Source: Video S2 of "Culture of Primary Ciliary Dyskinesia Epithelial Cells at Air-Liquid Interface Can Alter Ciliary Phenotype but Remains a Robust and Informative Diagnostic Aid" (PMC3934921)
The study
The authors compare cilia of human nasal epithelium, from patients referred for PCD testing, before and after the cells are cultured and grow new cilia at an air-liquid interface (ALI). Cilia are examined by high-speed video and electron microscopy.

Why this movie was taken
It is the after-culture recording of a subject judged not to have PCD; Video S1 is its companion from the same subject. Basal cells from a nasal brushing were expanded, grown at ALI until cilia appeared (weeks), then imaged live at 37°C with a x100 objective. Ciliated epithelium is normally viewed side-on. Single panel, unstained transmitted light, greyscale, no fluorescent marker. Recorded at 500 frames per second and played at 30; if every recorded frame was kept, frames are 2 ms apart and 251 frames last about 0.5 s. No scale bar or clock. Which of the two centres filmed it is not stated. The S1 caption says "before and after" culture, so the before/after split between files is slightly unsure.

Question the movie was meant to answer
How do the cilia of this subject behave after culture: do they move, and with what pattern and coordination?

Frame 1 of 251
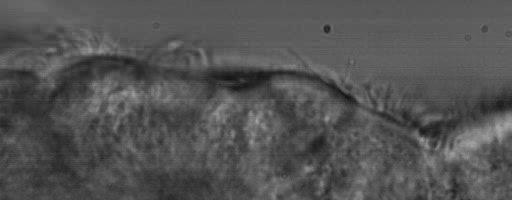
This is a sheet of human nasal epithelium seen edge-on, its apical surface facing the culture fluid. Multiciliated cells carry motile cilia, each a 9+2 microtubule axoneme whose dynein arms use ATP to slide neighbouring doublets. Anchoring and linking structures turn that sliding into bending, normally a fast, nearly planar effective stroke followed by a curled recovery stroke. In healthy airway at 37°C, cilia typically beat at roughly 10 Hz or a little more, and neighbours are coupled through the fluid into travelling waves that move mucus. PCD mutations stop, stiffen or disorganise this cycle. Because these cilia were probably regrown from basal cells, their beat should reflect the cells' inherited machinery more than earlier infection or inflammation, and half a second should capture several cycles.

The basal cells have differentiated, but ciliation looks patchy: tufts stand on a domed cell, on the sloping surface and in the cleft between two bulging cell masses, while the stretch between has few resolvable cilia. Some shafts are straight and others strongly arched, as expected if they were caught at different stroke phases, though immobile cilia could also rest in mixed postures. One frame cannot settle whether they beat, or whether they are coordinated.

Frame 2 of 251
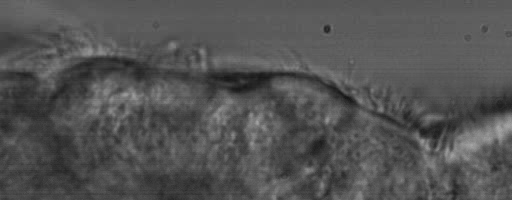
The cilia are motile: their axonemes changed shape within a single frame step while the cell bodies beneath stayed essentially in place, so the bending is probably driven by dynein in the shafts rather than by drift of the tissue. Beside the domed cell, strongly arched cilia gave way to shorter, more upright profiles; on the dome, the tuft now includes long shafts swept outward along the surface. Cilia on the slope and in the cleft also altered posture, though less. This makes the earlier alternative of immobile cilia resting in mixed postures unlikely for the clearest tufts.

Several fine shafts now show on the crest where I had seen few, so ciliation there was probably underestimated.

A visible step in 2 ms is compatible with an ordinary airway beat, because a cilium beating at 10 to 15 Hz can cross its fast stroke in a handful of such frames; part of this first difference is an image-wide change, so the faintest shifts count for little. Two postures cannot give stroke direction, frequency or coordination.

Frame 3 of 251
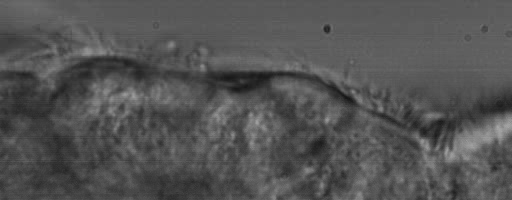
The cilia keep bending from fixed bases, and the changes differ between tufts, so this is active beating at different local postures rather than the tissue rocking. In the cleft, several neighbouring shafts now stand out along more of their length, nearly straight and parallel, with their roots unmoved. That shared tilt suggests the cilia there have a similar orientation and perhaps a similar phase, as basal body alignment and fluid coupling would favour, though one posture cannot show a wave. On the slope, the shafts lean and blur slightly differently but remain short and upright.

On the dome, the tuft has rearranged again, with some shafts straighter and others lying low beside the cell. The fine crest cilia that rose into the fluid are now barely resolvable, having probably swept down or out of the focal plane. Stroke direction and frequency remain open, since no tuft has yet been seen to return to an earlier posture.

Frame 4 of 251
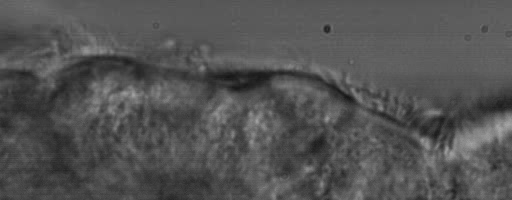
The cleft cilia are re-extending as a group. The same parallel shafts stand on the same roots, but the arched top of the tuft has lifted again, at about the pace of the earlier steps, and the outer halves lean a little toward the facing cell mass. Because the shafts keep their spacing, they are probably moving through nearly the same phase, which modestly strengthens the earlier reading of shared orientation. A steady rise from a bent posture means these cilia are in mid-swing rather than paused at a reversal. It could be the recovery stroke, in which dynein re-straightens a folded shaft, though direction is not yet shown.

Other tufts are doing something different. On the slope, cilia that projected into the fluid have sunk into shorter, looped profiles closer to the surface, while beside the domed cell some low-lying shafts have given way to a more upright profile. The tufts are therefore not all at the same phase. A metachronal wave would give such offsets, but so would independent beating, and only following the order in which neighbours move could separate them. No tuft has yet completed a visible cycle.

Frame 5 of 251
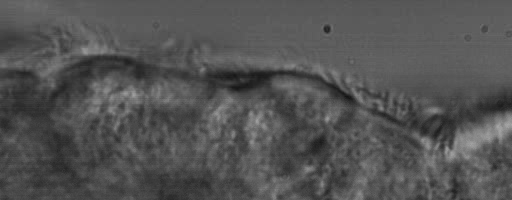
The cilia beside the domed cell are still rising from low beside the cell. More of them now fan up into the fluid as separate, nearly erect shafts, continuing the change that began in the last interval. Two steps in the same direction from fixed bases suggest sustained dynein-driven bending rather than jitter. This could be the tuft unfolding from recovery or entering its effective stroke, because an upright posture occurs in both.

The cleft cilia continue to re-extend. Their roots hold while the arched top of the tuft climbs further, and the outer parts curve over with the tips crowded together, so the bend is now probably concentrated in the distal shaft. That is a continuous swing at a near-constant pace. On the slope, the upper cilia are folded into low loops, near their lowest posture, while short shafts nearer the cleft stand apart and are shifting toward the crest. Neighbouring stretches of the slope are thus at different points of the beat, folded toward the crest and still standing toward the cleft. Tufts remain at different phases, and no full cycle or wave is yet demonstrated.

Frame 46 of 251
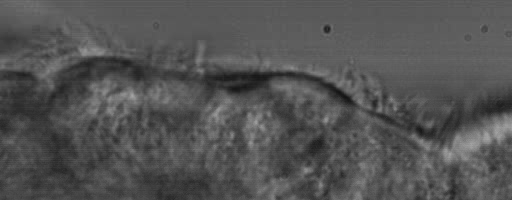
The cilia keep beating across the sheet while the epithelium beneath them holds its shape, so motility is sustained rather than a brief twitch. The cleft tuft has now run through a whole cycle. It extended into long shafts, swept down toward the dome within about 5 frames near frame 18, lay low and bent, then re-extended, and its frame 1 posture returned about 31 frames later. At 2 ms per frame that is about 62 ms, or 16 Hz. The cleft cilia again stand long and nearly straight, leaning toward the facing cell mass from unmoved roots, as if cocked for the next stroke. Such a range, from strongly bent to straight, argues against stiff axonemes. The fast sweep of extended shafts is probably the effective stroke, directed toward the dome.

The beat also travels. Crestward motion peaks first at the crest, near frame 22, then on the upper slope near 27 and the lower slope near 34, about 25 ms from crest to lower slope, while slope cilia just behind the front fold into loops. That is a metachronal wave along these neighbours. An upright tuft now stands between dome and crest, at its own phase.

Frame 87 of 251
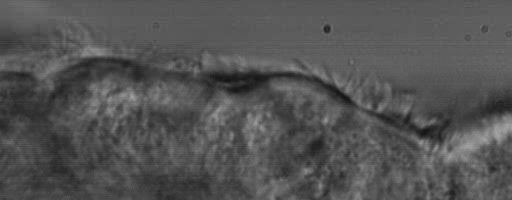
The epithelium keeps beating with no sign of fatigue: the cell outlines are unchanged, and the same cells still carry mobile tufts, so dynein activity is sustained across the sheet. The cleft tuft has made two more fast sweeps toward the dome, near frames 48 and 79, at the same interval of about 31 frames. The slope cilia now show the other half of the cycle best. They rose over several frames from a low, crowded posture into separate, nearly erect shafts, while long, nearly straight crest cilia at the top of the slope swept toward the domed cell. The cleft cilia, just past their sweep, are short and bent, with crowded tips, and barely move.

Posture is therefore graded along this surface: crest cilia lean toward the dome, slope cilia stand upright and cleft cilia remain bent. The order of movement agrees with the earlier beat, because crestward motion peaked at the crest near frame 54 and reached the lower slope near 68. A second pass in the same order makes independent beating unlikely and supports metachronal coupling, probably through the fluid. The varied, flexible bending still argues against immobile or stiff axonemes.

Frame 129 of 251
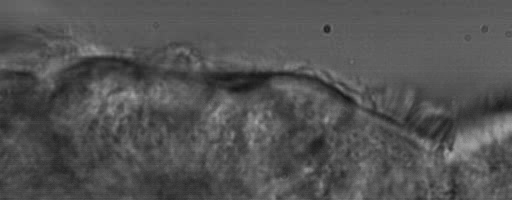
The epithelium is in the same working state: the tissue has not shifted, the same cells carry moving tufts, and the cilia still bend through a wide range, so dynein-driven beating remains sustained.

The cleft cilia show best how the bend is organised. From a crowded, bent posture they unfold together over a few frames into longer, parallel shafts, straight near their unmoved roots but still curved at the tips toward the facing cell mass. A bend persisting distally after the base has straightened fits bending that travels from base to tip, as in normal motile axonemes, and probably belongs to the later part of recovery.

Meanwhile crest cilia lie folded along the surface, slope cilia rise upright, and a tuft between dome and crest lifts into a hooped profile. In this interval one wave can be followed the whole way. Crest cilia flattened toward the dome near frame 87, upper-slope cilia near 91, lower-slope cilia near 100 and cleft cilia near 110, a delay of about 45 ms or roughly three quarters of a beat, and the crest was already rising again before the cleft swept. The wave therefore runs from crest to cleft, opposite to the crestward fast stroke, which is an antiplectic pattern along this visible line.

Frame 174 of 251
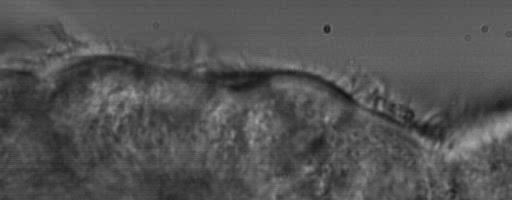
The epithelium is still in the same working state: the tissue outline holds, the same cells carry moving tufts, and no tuft has stalled, so ATP-driven dynein activity continues.

The cleft cilia now show that their speed is uneven. Over a few frames they passed from broad, smeared arcs, as expected of shafts moving too fast to resolve, into a short, crowded posture with tips curved toward the facing cell mass. The tips then sank more slowly while the roots stayed fixed. The smear fits an effective stroke toward the dome, with the folded form beginning recovery, although some cilia may also have moved out of focus.

Crest-edge cilia meanwhile stand away from the surface, slope cilia are folded into low loops, and the dome tuft fans upward. The same order led up to this moment: crestward motion peaked at the crest near frame 148, on the upper slope near 152 and on the lower slope near 163, and the cleft swept last, near 172. The cleft's two sweeps in this interval, near 141 and 172, are again about 31 frames apart. Neighbours share posture while successive tufts follow in sequence, as metachronal coupling predicts, and both the rate and the wave direction have held.

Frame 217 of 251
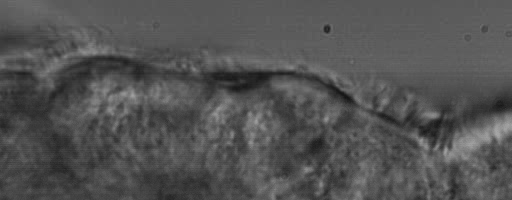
The epithelium is in the same working state after another run of beats: the same cells carry moving tufts and none has stalled or stiffened, so dynein-driven beating is sustained to near the end of the recording.

Stroke direction is again clear. Crest cilia, long and nearly straight, swept toward the domed cell and flattened against the surface, while slope cilia opened from loops into taller shafts and cleft cilia unfolded from a low, crowded bend into parallel shafts leaning toward the facing cell mass. Extended shafts moving toward the dome, and curled ones re-extending on the cleft side, fit an effective stroke toward the dome and a recovery in the opposite direction.

Crest flattening, slope erect and cleft unfolding resembles the combination at frame 129, so phase order is largely kept among crest, slope and cleft, which beat at about 15 to 16 Hz. The dome tuft does not share it: it repeats only every 40 frames, about 12.5 Hz, and has fallen more than one beat behind the cleft by now. With the crest leading, the wave runs against the effective stroke. That matches the classical antilaeoplectic (backward and sideways) description of airway cilia, although excised tracheae from six species gave waves moving with transport (PMC8827335).

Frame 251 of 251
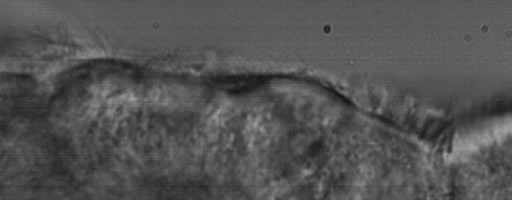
The cleft cilia finish the recording re-extending for another stroke. At frame 217 they were already unfolding, and after an intervening swing near frame 233 they repeat this: over the last few frames, a low, crowded tuft opens into longer, parallel shafts leaning away from the dome, on unmoved roots. This repeat fits the later part of recovery, with the axonemes probably being cocked for an effective stroke toward the dome. Meanwhile the dome tuft lowers its long, nearly straight shafts outward, away from the crest. That matches the direction of the crest stroke, so the cells probably share a beating polarity even though the dome tuft keeps a slower rhythm of its own. Slope cilia remain more erect than cleft cilia, consistent with the phase offset kept along that surface.

Overall, the cilia show sustained, flexible, repeating beating, with a wave that passes from crest to cleft, against the stroke. This argues against immotile or stiff cilia, though it cannot alone exclude every form of PCD. At 2 ms per frame the cleft rate is about 16 Hz, inside the 5 to 17 Hz measured in other nasal cultures at 37°C (PMC12193728), so the stated frame rate is plausible.

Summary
Multiciliated cells in this epithelium kept a steady beat throughout while the tissue beneath held its shape. Dynein-driven sliding, converted into bending, moved each shaft about a fixed root. In the cleft, fast sweeps recur near frames 18, 48, 79, 110, 141, 172, 202 and 233, about every 31 frames. At 2 ms per frame that is about 62 ms, or 16 Hz. The crest, the slope and the tuft between dome and crest beat at about 15 to 16 Hz, but the dome tuft repeats only every 40 frames (80 ms, about 12.5 Hz).

Each cycle is asymmetric. Cleft cilia sweep down toward the dome in roughly 5 frames (10 ms), stay low and bent for about 10 to 14 (20 to 28 ms), re-extend over about 8 to 10, and stand long for a few frames before the next sweep. The quick sweep of extended shafts is probably the effective stroke and the bent return the recovery. Frames 1 to 5 catch re-extension, and frame 46 (about 90 ms) shows long shafts just before a sweep.

The beat travels. The crestward stroke passes from crest to upper slope, lower slope and cleft in nearly every beat; between frames 87 and 110 it took about 45 ms.

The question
Yes, the cilia move, with a regular, flexible, wide beat. Cleft cilia are long at frame 46, folded at 174 and re-extending at 4 and 251, with about eight consecutive cycles and no stall. Coordination is present but local. From crest to cleft, neighbours keep an ordered delay, and a metachronal wave runs opposite to the stroke. The dome tuft, on a slower rhythm, slips by more than one beat relative to the cleft and is not phase-locked to it.

These cilia are not immotile or evidently stiff, consistent with the non-PCD judgement, and 16 Hz lies within the 5 to 17 Hz of other nasal cultures at 37°C (PMC12193728). Frequency alone would not settle it: CCDC65-mutant PCD cilia beat at 14.5 Hz, faster than controls, but stiffly and with a limited stroke (PMC3753302), unlike these. The movie alone cannot exclude PCD forms with near-normal beating, nor show change from before culture. In the companion recording of the same subject the ciliated edge is dominated by about 9 to 10 Hz; if that is the pre-culture sample, the regrown cilia beat faster, but this compares one field with another.

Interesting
1. One epithelium holds at least two rhythms, 12.5 Hz on the dome and about 16 Hz from crest to cleft. Coupling, perhaps through the fluid, may entrain closely packed neighbours but fail across a poorly ciliated stretch, or cells may differ in maturity or ATP supply. Confidence is high for the difference and low for its cause. Mapping frequency against distance and cilia density over longer recordings would test it.

2. Dome and crest cilia both appear to sweep away from the cleft, so separate cells may share polarity after regrowth in culture, where no original tissue axis was imposed. Confidence is moderate for these few tufts. Basal-foot orientation by electron microscopy, and top-view imaging with planar polarity markers, could test it.

3. Along this edge the wave runs against the stroke, as in the classical antilaeoplectic (backward and sideways) picture of airway cilia, whereas excised tracheae of six species gave waves moving with mucus transport (PMC8827335). Confidence is high for the order of movement seen here and moderate for the antiplectic label, because a side view shows only one component of the wave. Top-view imaging with tracer beads would give the full wave direction and flow; raising viscosity would test fluid coupling.

